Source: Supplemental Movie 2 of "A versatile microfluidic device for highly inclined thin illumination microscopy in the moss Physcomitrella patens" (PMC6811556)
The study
The authors test a PDMS microfluidic device for highly inclined and laminated optical sheet (HILO) imaging of living moss cells, which lights a thin layer near the coverslip. Small clusters of protonema cells (tip-growing filament tissue) are injected into shallow channels and left to regenerate for 3-4 days. Protonema cells grown in agar are about 21.5 µm in diameter.

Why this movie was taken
It compares channel depths with the usual preparation. Four panels, left to right: 4.5, 8.5 and 15 µm deep channels, and a freshly prepared sample pressed between two coverslips as reference. All cells express GFP-tubulin, which labels microtubules (shown in grey, bright on dark). No drug is added. Each panel is a single focal plane, taken with a 100x lens every 3 s for 5 min (clock printed in min:sec). Scale bar 5 µm.

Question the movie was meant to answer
What do the microtubules near the cell surface look like and how do they behave over time in each set-up, and does this differ between channel depths and the coverslip sample?

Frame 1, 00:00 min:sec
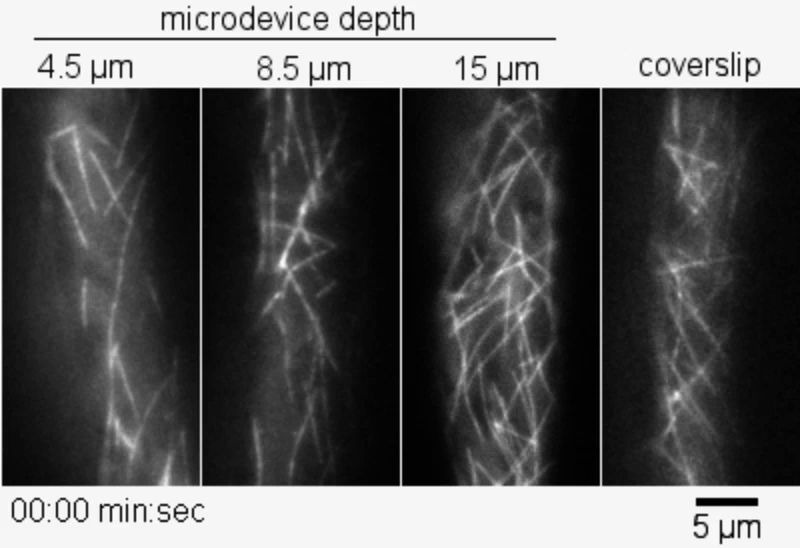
These moss protonema cells build their interphase microtubules without a centrosome. In plant cells generally, γ-tubulin complexes nucleate new filaments at dispersed sites, often on existing microtubules. The plus ends then alternate between growth and abrupt shrinkage, while crosslinkers such as MAP65 bundle filaments that meet. In tip-growing protonema this network helps guide growth, organelle positioning and division. GFP-tubulin joins the polymer, so lines report microtubules and the diffuse haze is probably free tubulin plus out-of-focus filaments.

The test is mechanical as well as optical. Cells normally about 21.5 µm across must flatten to fit every channel, most severely at 4.5 µm, and may have adapted over days of regrowth, whereas the coverslip cell has just been pressed.

At the start, all four cells hold intact polymer. The cell at 15 µm has a dense mesh of crossing, mostly oblique-to-lengthwise microtubules. The 8.5 µm cell has fewer, with a brighter stretch that suggests bundling or overlap. The other two are sparser still: the 4.5 µm cell has a few mostly lengthwise filaments, including a long axial one, over the strongest haze relative to its filaments, and the coverslip cell a loose crossing net. With one cell and one plane each, density could reflect cell-to-cell variation or focal depth as much as confinement. Turnover cannot be judged yet.

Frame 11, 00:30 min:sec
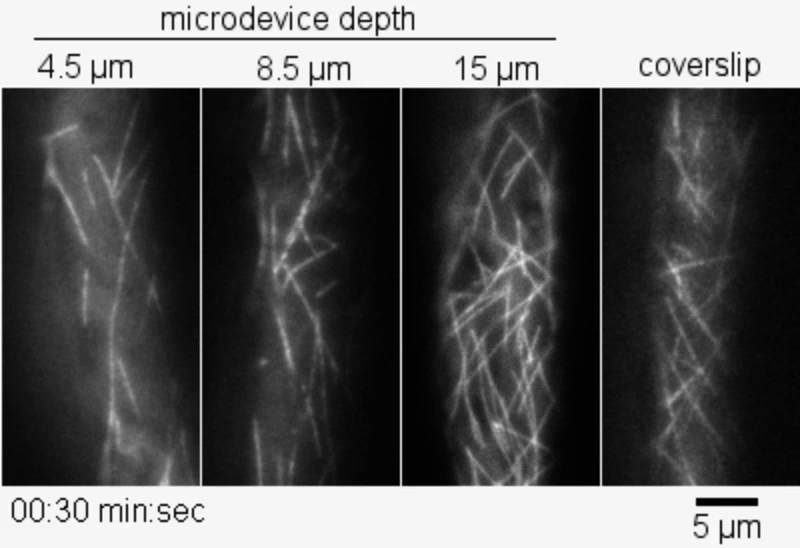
Microtubules are turning over in all four cells, even the most flattened one, while each network keeps its overall layout. In the 4.5 µm cell, an inner filament retreats from its upper end to a short remnant and the bright V lower down fades, yet the long axial microtubule persists. The 8.5 µm cell shows both phases: a filament below the central cluster lengthens by roughly a few micrometres while a crossing one disappears. Its bright stretch dims, as if overlapping polymers had been lost or separated.

In the 15 µm cell, two filaments in the upper region shorten progressively, opening the mesh, but the dense central crossing remains. The coverslip cell loses the transverse part of its upper cluster within about 15 s, whereas many lower crossings survive.

Progressive shortening along a filament's own track fits depolymerisation better than a focus shift, although tilting out of the plane could explain some losses. Longer survival probably reflects crosslinking or chance. Thirty seconds is too short to rank turnover by depth.

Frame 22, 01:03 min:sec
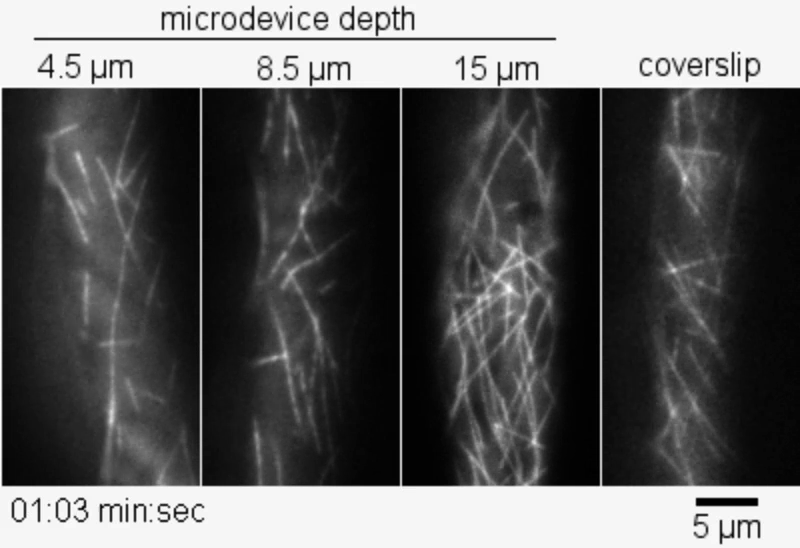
Microtubule assembly and loss now run side by side in all four cells, and one filament does both in turn. In the 4.5 µm cell, the inner filament that had retreated to a short remnant by about 00:36 reverses near 00:45 and regrows along the same track, gaining about 2 µm by 01:03 at roughly 8 µm/min. Loss and regain at one end fit catastrophe followed by rescue better than a focus shift.

In the coverslip cell, a transverse filament emerges from the left side of the upper cluster at about 00:48 and extends to roughly 4 µm, partly replacing the one lost earlier. Lower down, the same cell loses several of its crossing diagonals.

Near-transverse filaments also appear against the axial ones in the 4.5 and 8.5 µm cells. The one at 8.5 µm lengthens from a spot about 2 µm beside an existing microtubule until it touches it, probably after nucleation in the cytoplasm, although movement into the focal plane is possible.

At 15 µm, a short filament in the upper opening shrinks toward a neighbouring microtubule and is gone by 00:51, at roughly 10 µm/min. That is consistent with catastrophe and near the 7.9 µm/min mean of fast depolymerising ends in other moss work (PMC5944918). Even severe flattening has not stopped turnover.

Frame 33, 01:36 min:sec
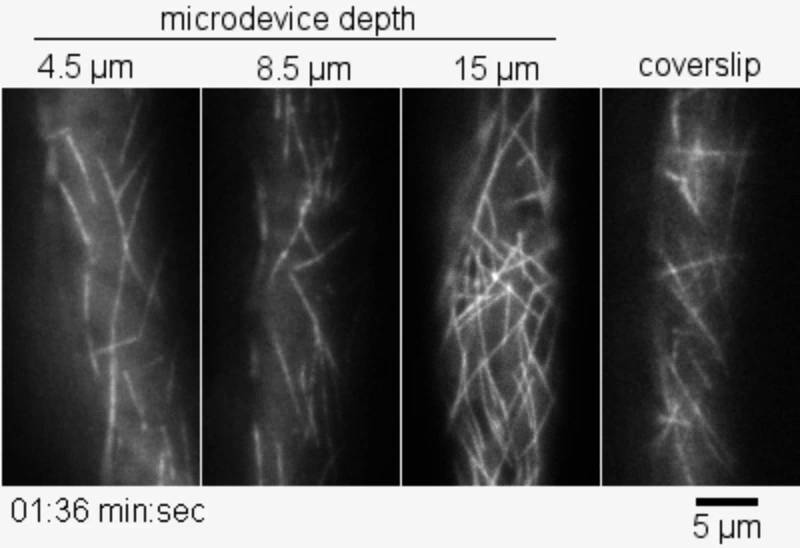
The cells now show where single filaments grow and where they end, with gain and loss still coexisting at every depth. In the 15 µm cell, a faint stub in the upper opening, first seen near 00:57, elongates sideways to about 3 µm by 01:18, at roughly 9 µm/min and plausible for plus-end growth, then stops lengthening at the lateral filaments. A short spur appears on a neighbouring microtubule by 01:24 and persists, possibly branch nucleation by γ-tubulin. A new bright focus in the central mesh is probably fresh overlap.

The transverse microtubules have different fates. The 8.5 µm cell's shortens to a remnant by 01:18 and is gone by 01:24, while the 4.5 µm cell's lengthens until it meets a side filament. The coverslip cell's reaches about 6 µm, nearly spanning the visible network, as the diagonal beneath loses its upper part. These contrasting fates fit dynamic instability of individual filaments and show no clear ranking by depth.

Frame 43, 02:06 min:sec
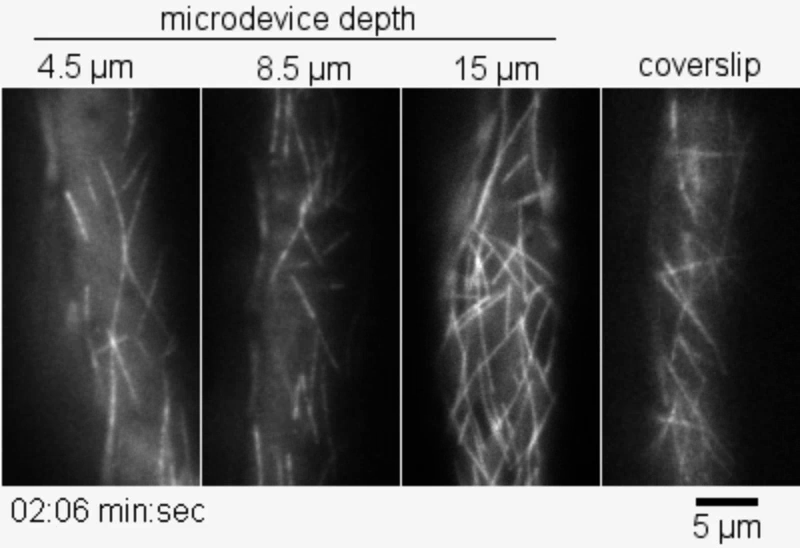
The microtubule networks keep reassembling at every depth, and individual filaments now appear to change position as well as length. In the 4.5 µm cell, a short oblique filament gains length at its upper end and loses it below, advancing about 2-3 µm until it meets the long axial microtubule and a bright focus forms there. Treadmilling would produce this, though motor-driven sliding is possible. The transverse filament meanwhile shortens, and the inner filament that had regrown collapses again to a short remnant by 02:00, at about 10 µm/min.

In the 15 µm cell, a filament above the mesh loses nearly 2 µm within 6 s and is gone by 01:51, consistent with catastrophe. The microtubule bearing the spur shrinks from its upper end after 01:48 and past the spur's base by about 02:00, so the spur, now nearly 3 µm long, is left free because its neighbour disappears; its own base stays in place. Central bright foci vanish and others form nearby, supporting transient overlap.

The 8.5 µm cell's side filament opens a gap at about 02:03 where it crosses an oblique one, and one of its pieces starts to vanish while the other persists. Severing fits, because katanin cuts at such crossovers in other plants (PMC10095862), though a focus change could mimic it. The coverslip cell loses the short bright arm of its upper cluster, but its long transverse filament persists.

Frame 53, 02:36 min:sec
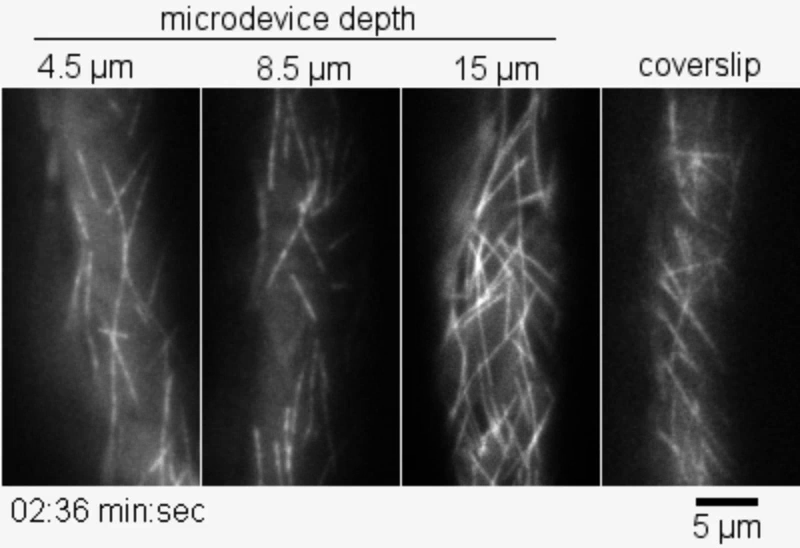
Individual microtubules now lose or gain several micrometres at one end while the networks keep their layout. In the 15 µm cell, an axial microtubule grows out of the mesh into the upper opening, gaining about 3 µm at nearly 8 µm/min until it reaches the freed spur by about 02:30. The spur also grows, toward the lateral filaments on the opposite side, at roughly 7 µm/min and stops on reaching them, about 5-6 µm long, so it has outlived its separation. The flank meanwhile loses its oblique filaments by 02:27.

In the 8.5 µm cell, the long oblique filament below the centre retreats from its lower end after about 02:12, at around 10 µm/min at first. About 4 µm remains at 02:36 and the end is still receding, so nothing yet shows a rescue or a stabilised segment.

The coverslip cell's lower crossing shortens to a stub by 02:15 and disappears by 02:21. A diagonal above it gains about 3 µm at its upper end, at 7-8 µm/min, while its lower end moves far less, so growth explains it better than sliding.

In the 4.5 µm cell, the bright flank filament fades while the inner one that had collapsed regrows beside it along its old track, a second apparent rescue, and the axial microtubule still persists. Remodelling therefore continues under the strongest confinement.

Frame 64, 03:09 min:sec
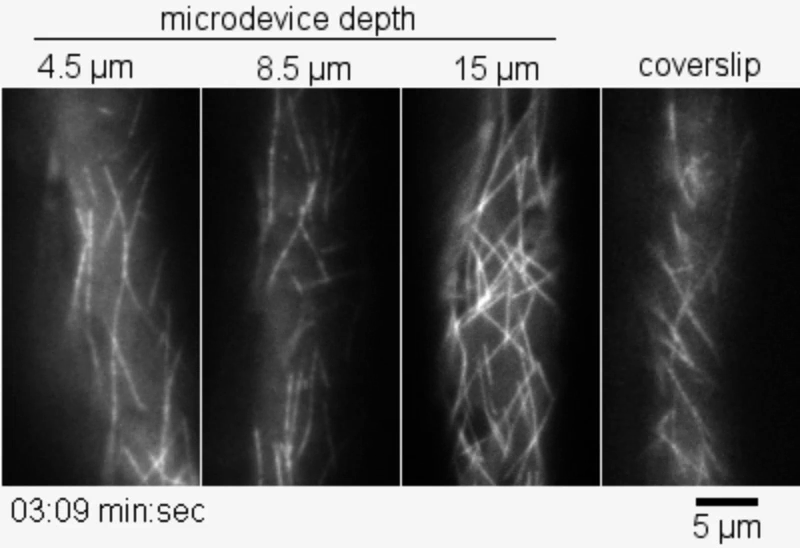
Catastrophes now claim several of the transverse microtubules that earlier growth had built, so a filament's survival for a minute or more has not made it permanent. The coverslip cell's long transverse filament, present since about 00:48, fades and is gone by 02:54. The crossing one below it shortens to a stub of about 2 µm and then holds, as a pause or rescue would allow. In the 15 µm cell, the side filament that had spanned part of the upper opening since 01:18 loses its free length between 02:45 and 02:54, leaving only a remnant at the lateral filaments, whereas the freed spur keeps its full length.

Lower in that cell, a long diagonal retreats several micrometres toward a crossing, while a new filament appears there at 02:48 and extends up into the mesh, leaving a bright overlap.

The 8.5 µm cell's oblique stub shrinks almost completely, with no lasting rescue, as a near-transverse filament forms beside its remnant. The 4.5 µm cell loses the short filament crossing its axial microtubule, which survives. Along one flank a filament grows up against older ones into a bright, closely packed set whose upper ends diverge, possibly held by MAP65-type crosslinking. Loss and assembly still coexist at every depth.

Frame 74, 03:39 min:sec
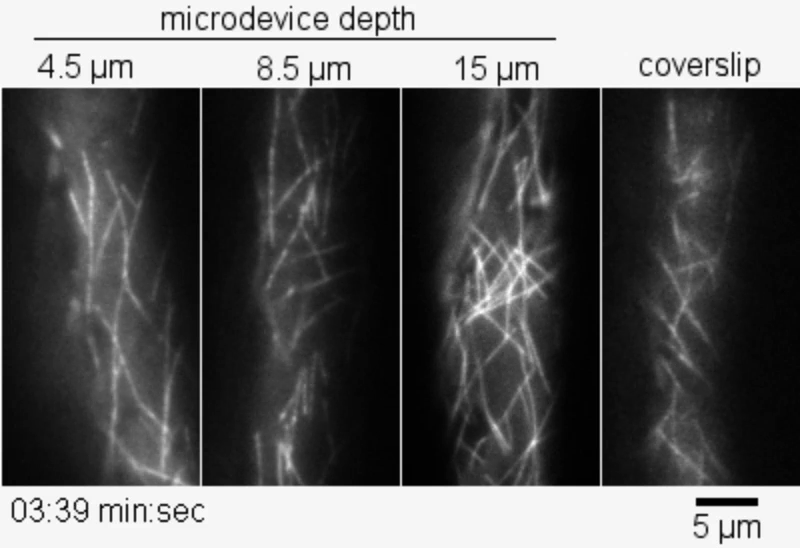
Regrowth now offsets catastrophe, and a shortened filament can re-enter growth. The coverslip cell's transverse stub, about 2 µm long and paused at 03:09, extends to roughly 4 µm and meets a lateral filament, consistent with rescue or renewed growth after a pause. Lower in that cell a long diagonal opens a gap near 03:27 and its upper piece recedes while its lower piece stays, as severing or a focus change could produce.

In the 8.5 µm cell, a new filament appears at 03:12 from beside an axial microtubule, at about 45° to it, and lengthens to 5-6 µm by 03:36 at roughly 8 µm/min; branch nucleation at about 40° is the commonest mode in Arabidopsis (PMC8211667) and may apply here. The upper near-transverse filament grows from about 2 to 4 µm by 03:24. The parallel axial set lower down breaks into short, staggered segments from about 03:30, by depolymerisation, severing or tilting out of focus.

In the 15 µm cell, the freed spur, full length until about 03:24, shrinks from its lower end at about 12 µm/min and is reduced to a stub. The bright central overlap becomes a fan converging on one flank, possibly through branch nucleation or filaments pivoting and bundling.

The 4.5 µm cell's flank set grows into a taller V: both arms lengthen at their upper ends while the lower contact holds, and the inner arm joins the filament above it. An oblique filament grows about 2 µm to reach it.

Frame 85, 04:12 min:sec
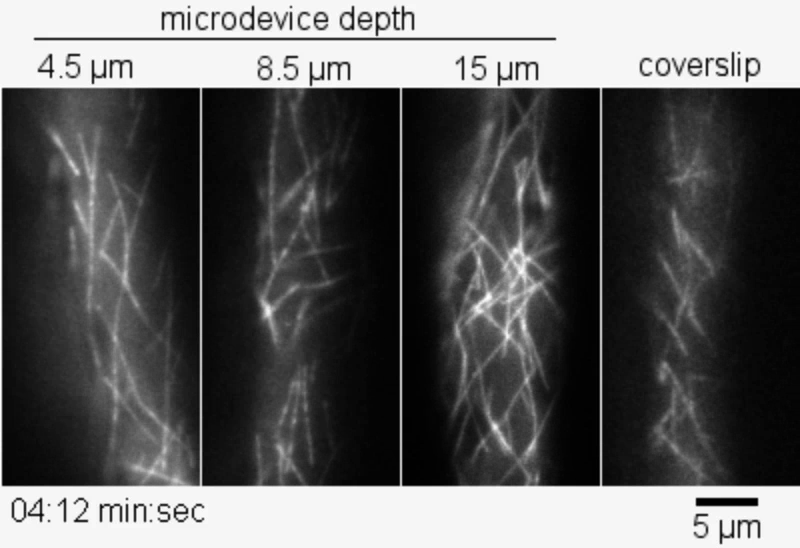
Microtubule growth now builds new contacts between filaments, while some of the earlier convergence comes apart. In the 8.5 µm cell, an oblique filament along one flank brightens steadily and a compact bright focus forms by about 03:57 where it meets its neighbours, reaching full brightness near 04:06, probably through overlap, though branch nucleation could add polymer there. Lower down, the staggered segments give way to a fan of longer, still beaded filaments. One gains roughly 3 µm after 03:54, fitting plus-end growth, so the earlier breakup was not lasting; severed pieces may have regrown, or filaments tilted back into focus.

The 15 µm cell loses most of its central convergent band by 04:12, leaving a small bright focus and a more open mesh there. The 4.5 µm cell lengthens an upper flank filament, by about 2.5 µm, and an oblique one that now crosses its neighbour. The coverslip cell loses its recently regrown transverse filament while an oblique one extends nearby, so that filament's recovery was temporary; lower down a short transverse filament appears about 03:57 and begins to lengthen.

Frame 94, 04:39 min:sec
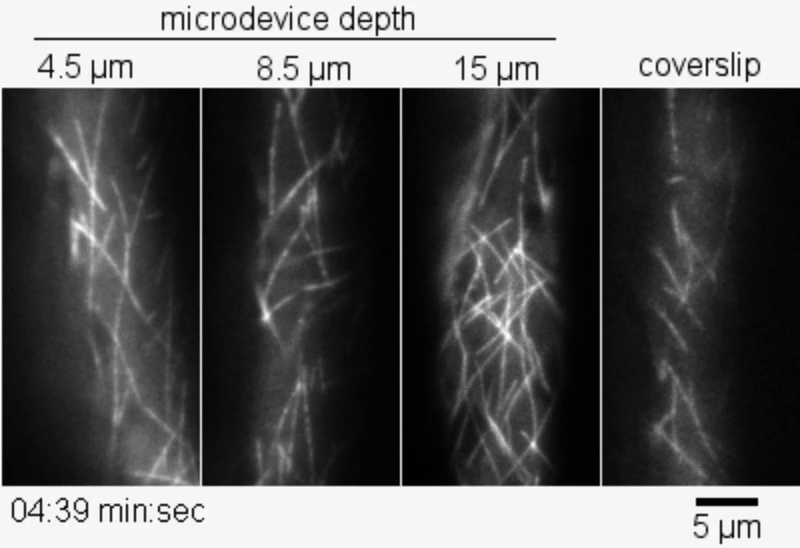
Microtubule growth now spans gaps between neighbouring filaments, even in the flattest cell. In the 4.5 µm cell, an upper flank filament roughly doubles to about 7 µm and crosses the newer, inner axial filament near the flank, leaving a bright overlap there. Below, an oblique filament crosses the same inner filament and extends back to the flank, where another bright focus forms, probably through overlap.

The 8.5 µm cell breaks and rebuilds a bridge. The filament joining the flank focus to the far side loses its middle from 04:18, its arm shrinks to a stub of about 1 µm at the focus by 04:24, then regrows outward and nearly closes the gap by 04:39. That fits catastrophe and rescue of an end growing away from a focus that persists throughout. An upper oblique filament also lengthens from about 5 to 8 µm.

The 15 µm cell refills part of its lower opening: a stub below the bright crossing reaches about 3.5 µm by 04:24, then other short filaments appear there, through nucleation or movement into focus. Its upper fork loses one arm, and the remaining axial filament shows a gap by 04:39, with its outer piece receding from the break as its inner piece stays, perhaps after severing.

The coverslip cell's upper cluster shrinks to a stub of about 1 µm by 04:30. The lower transverse filament, near 3 µm by 04:15-04:27, is gone by 04:39, again consistent with catastrophe.

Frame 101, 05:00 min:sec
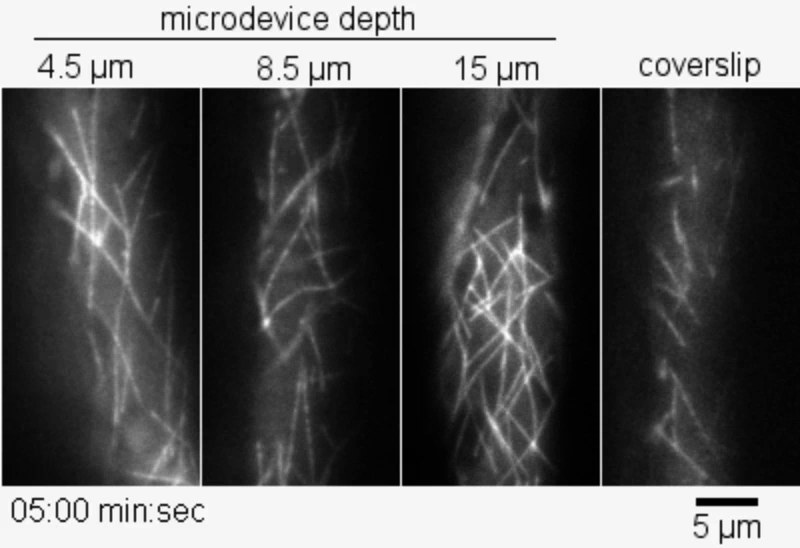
Dynamic instability continues to the end, with growth, catastrophe and new contacts still occurring in the flattest cell. In the 4.5 µm cell, the upper crossing filament extends nearly 3 µm more and reaches the long axial microtubule, which has persisted since the start, by about 04:57. The oblique filament below it pushes past the flank, and a bright focus forms where it crosses the inner axial filament, probably through overlap. Lower down, a thinned stretch of a long oblique filament becomes a clear gap, by severing or end shrinkage.

In the 8.5 µm cell, the arm regrowing from the flank focus closes its gap by about 04:45. One arm of the lower fan retreats about 3 µm toward its apex from 04:42 to 04:54 and is then gone, consistent with catastrophe, while oblique filaments appear above it. The 15 µm cell loses most of the segment beyond the axial gap by 04:48, but its dense mesh persists. The coverslip cell's upper stub regrows to about 2 µm beside a new short filament.

Five minutes thus show ongoing turnover in every set-up; one cell each cannot establish a depth effect on its rate.

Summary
Each protonema cell keeps a microtubule network near its surface by continually replacing its filaments. In plants generally, γ-tubulin complexes nucleate microtubules at dispersed sites, plus ends switch between growth and catastrophe, and crosslinkers such as MAP65 can stabilise overlaps. GFP-tubulin shows polymer gain and loss at every depth by 00:30–01:03.

Single ends show it best. In the 4.5 µm cell, an inner filament shrank to a remnant by 00:36, regrew from 00:45, collapsed again by 02:00 and regrew by 02:39, each phase at about 7–10 µm/min. In the 15 µm cell, a side filament grew at roughly 9 µm/min by 01:18 and lost its free length by 02:54; a spur was left free when its neighbour shrank past it at about 02:00, reached 5–6 µm and shrank after 03:24. The coverslip cell's long transverse filament lasted from about 00:48 to 02:54. The 8.5 µm cell lost about a quarter of its visible filament length by 02:06 and regained most by 04:12, building a flank focus from about 03:57. Network layout thus outlasted many of its filaments.

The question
Near the surface, the microtubules form mostly axial-to-oblique, crossing arrays, with some transverse filaments, and grow, shorten and make transient contacts in all four set-ups. The movie answers this descriptive part clearly: comparing 00:00, 02:36 and 05:00 shows turnover even at 4.5 µm, so strong confinement did not abolish dynamics.

It only partly answers whether depth matters. The 15 µm cell is densest throughout, and the coverslip cell becomes dimmer and sparser, losing roughly a quarter of both its haze and its visible filament length, but the order does not follow depth simply. With one cell and one plane each, cell variation, focus and bleaching remain possible explanations. The few ends that could be followed grew at about 4–9 and shrank at about 8–17 µm/min, too few to compare depths.

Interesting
The 8.5 µm cell holds a bright flank focus from about 03:57 to 05:00. One arm shrank to a stub there by 04:24, then regrew outward and rejoined its far piece by about 04:45, so at least one growing end leaves the focus. It could be a nucleation site, anchored minus ends or lasting overlap. I am confident that it persists and that the arm regrows, but not of its cause. Imaging EB1 with γ-tubulin would test it.

Two filaments opened gaps from which one piece receded while the other stayed: at 8.5 µm at a crossover near 02:03, and at 15 µm near 04:36. Katanin severs at crossovers in other plants (PMC10095862), so severing is plausible; focus could mimic a gap but less easily this one-sided loss. Confidence is moderate; labelled katanin, or its loss, would test it.

The coverslip cell loses visible polymer, whereas the 4.5 µm cell keeps its total while building crossing filaments after 03:39. Fresh compression might destabilise microtubules, while days of regrowth allow adaptation. Confidence is low, because bleaching or focus drift could contribute. Replicate cells, followed with a focus lock and a non-microtubule reference label at several times after pressing, would test it.

